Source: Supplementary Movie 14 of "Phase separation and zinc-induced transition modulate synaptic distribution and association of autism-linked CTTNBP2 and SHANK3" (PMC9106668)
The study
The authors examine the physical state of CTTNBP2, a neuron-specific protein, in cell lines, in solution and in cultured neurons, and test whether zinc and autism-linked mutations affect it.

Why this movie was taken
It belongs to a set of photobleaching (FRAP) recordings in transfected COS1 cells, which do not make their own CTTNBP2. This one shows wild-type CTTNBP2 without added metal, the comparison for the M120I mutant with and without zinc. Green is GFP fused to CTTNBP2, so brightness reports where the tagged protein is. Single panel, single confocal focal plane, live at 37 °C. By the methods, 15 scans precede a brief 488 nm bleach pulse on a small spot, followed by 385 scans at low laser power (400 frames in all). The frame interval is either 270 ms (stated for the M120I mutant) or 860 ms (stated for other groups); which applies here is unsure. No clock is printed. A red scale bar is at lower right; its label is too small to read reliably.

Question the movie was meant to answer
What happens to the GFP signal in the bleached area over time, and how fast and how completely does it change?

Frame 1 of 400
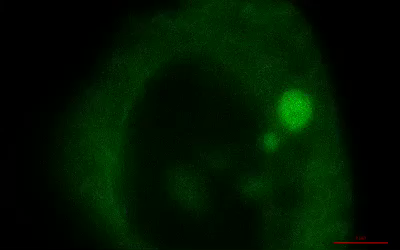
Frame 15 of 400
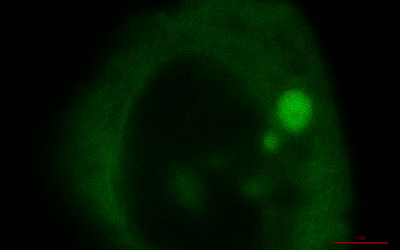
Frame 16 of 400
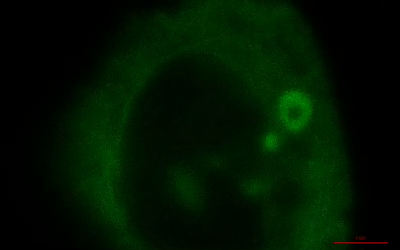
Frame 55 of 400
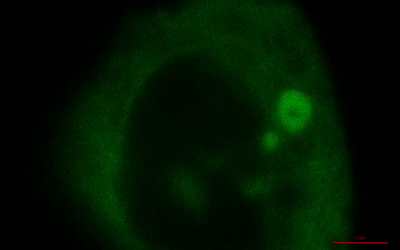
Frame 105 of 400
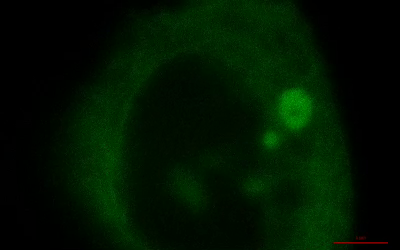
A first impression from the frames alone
The ring brightens together with the core, so the early recovery may include GFP switching back on as well as protein movement. Seen: after the pulse the whole body dims, then core and ring rise together. The earlier notes put the total at about 73% to 84%, with half of that gain in about 8 scans, and it then stalls near 85% while cytoplasm and neighbour stay fluorescent. Exchange across the surface would be expected to continue while an unbleached cytoplasmic pool remains. Known: GFP variants can enter dark states under strong 488 nm light and partly return without molecular movement. Inference: the fast phase could mix reversible dark-state recovery, supply from unbleached parts of the body above and below the plane, and real exchange. The slower filling of the core at constant total would then be the cleaner measure of CTTNBP2 mobility. The notes considered out-of-plane supply but not reversible bleaching.

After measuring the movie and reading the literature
Bleached droplet ring re-brightens even with zinc
After a laser spot darkens a protein droplet, its outer ring re-brightens by a similar share in all six cells examined, three with zinc and three without, whereas the bleached centre refills well only in the three without; whether the ring's glow returns by protein movement or by the green tag switching back on was not tested.

No fixed-cell, pulse-power or alternative-tag test exists in these files, and the one indirect test of light-driven return, whether recovery follows scans and not seconds, was inconclusive. The mechanism is therefore inferred.

The observation itself holds. A pulse on one pixel darkened the centre of a GFP-CTTNBP2 body and dimmed its ring. Whole-body signal fell to 0.705, then rose to 0.80 by frames 29-35 and 0.826 by 51-80, core and ring together, while cytoplasm stayed nearly flat. The later 'stall' is partly imaging bleaching: corrected recovery still climbs from 0.46 to 0.53 of the loss between about 18 and 65 s. Frames are 270 ms apart (Figure 3c).

Mixing inside a closed body would darken the ring and fails as a model. In M14 a recovery proportional to local loss fits better than surface exchange, although the rim leads the core (0.40 versus 0.28 of the loss at 5 s). Proportional recovery does not single out dark states: supply from above and below, or a freely exchanging sub-pool, predicts it too.

The zinc movies are an imperfect stand-in for fixed cells. In the core, about 19 scans restore 0.31-0.57 of the loss in 3 of 3 movies without zinc and 0.07-0.14 in 3 of 3 with zinc. In the ring they restore 0.32-0.43 in both sets. Gain climbs with loss in 3 of 3 without zinc and weakly or not at all in 3 of 3 with zinc. Surrounding haze regains too little to explain the ring.

So movement supplies most of the core's rise, while a component that survives zinc could supply most of the ring's. GFP photoswitching is a candidate: immobile H2B-GFP regains 6.5-16%. Against it, zinc rings regain a larger fraction than that, they rise faster than M14's ring, and the least-bleached pixels of M8 and M15 gain no more than those with zinc. A mobile shell left by zinc would also fit. There is one body per movie, two matched pairs, and three FRAP movies unopened.

The interpretation is partly supported: possible for the ring, unlikely for the core. The paper measures the bleached spot, so its zinc comparison stands; I found no ring analysis or photoswitching control in the passages and figures seen. The GFP artefact is established, and a fast uniform droplet recovery of unknown cause is in print. This is a new instance of a known kind. Fixed cells or a Halo-TMR tag would decide it.

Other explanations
1. Surface exchange with cytoplasm plus internal diffusion only. Against: fits M14 worse than local proportional recovery (chi2/N 3.73, 3 parameters, versus 1.22, 4 parameters; BIC 2258 vs 758; mixing alone 186; one movie fitted). The better model still leaves small patterned residuals (about 0.01) and a near-zero diffusion coefficient, so it is descriptive. For: M14's rim leads its core at 5 s (0.40 vs 0.28); in the zinc movies the regained fraction rises away from the bleach point. At matched radius the edge trend is within noise in M14, reversed in M8. ~15%.
2. Local supply that is real movement: axial supply from less-bleached planes, or a freely exchanging sub-pool. Fits M14 as well as dark states do; the data cannot separate them. Main cause of the ring's rise ~40%; of the core's ~85%.
3. Refilling of out-of-focus cytoplasmic haze. Against: in 3 of 3 zinc movies the surround regains 0.9-2.4 counts by 19 scans, the ring 9.8-14.1. ~7%.
4. Drift, focus, saturation, global gain. M14 drifts 9.5 px over 400 frames, slowly, and was corrected; M9 and M16 move ~1 px or less, M13 up to 2 px; no clipping in the five bodies tested. ~3%.
5. Light-driven return per scan. Ring fractions agree better by scan number than by seconds (at ~1.4 s: 0.15 M14, 0.07 M8, 0.25 M15, 0.10 M9, 0.11 M13, 0.26 M16), but tau collapses on neither axis (3.9-11.6 scans, 1.9-5.5 s). Not supported.

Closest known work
Nearest: PMC4169462 (opened). H2B-GFP shows a 6.5-16% artefactual fast recovery from photoswitching, larger for weaker bleaches, ~1% with TMR-HaloTag. Same: fast partial recovery of a GFP tag after a strong pulse. Differs: chromatin, with a direct control. Left as new: only the ring-versus-core split with zinc in CTTNBP2 bodies, cause unproven.
PMC8580480 (opened): fast, uniform recovery across in vitro droplets 'with unknown cause', typically <5% of pre-bleach, excluded from fits. Same: droplet-wide quick rise not entering from the rim. Differs: unresolved at <30 ms frames; here it takes seconds.
PMC9758202 (opened): half-bleach analysis reads mixing from the dip of the unbleached half. Differs: here the ring was itself bleached and rises.
PMC9106668 (source, opened): bleached-region recovery and zinc immobilisation.
PMC3318116 (cited by PMC4169462) was not available.

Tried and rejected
Global brightness shift, duplicated frames, clipping, drift. Haze refill. A clear rim-to-centre front: not found at matched radius, though M14's rim leads its core. A 2D mask model returned nothing; replaced by a radial model. Scan-number scaling: inconclusive.

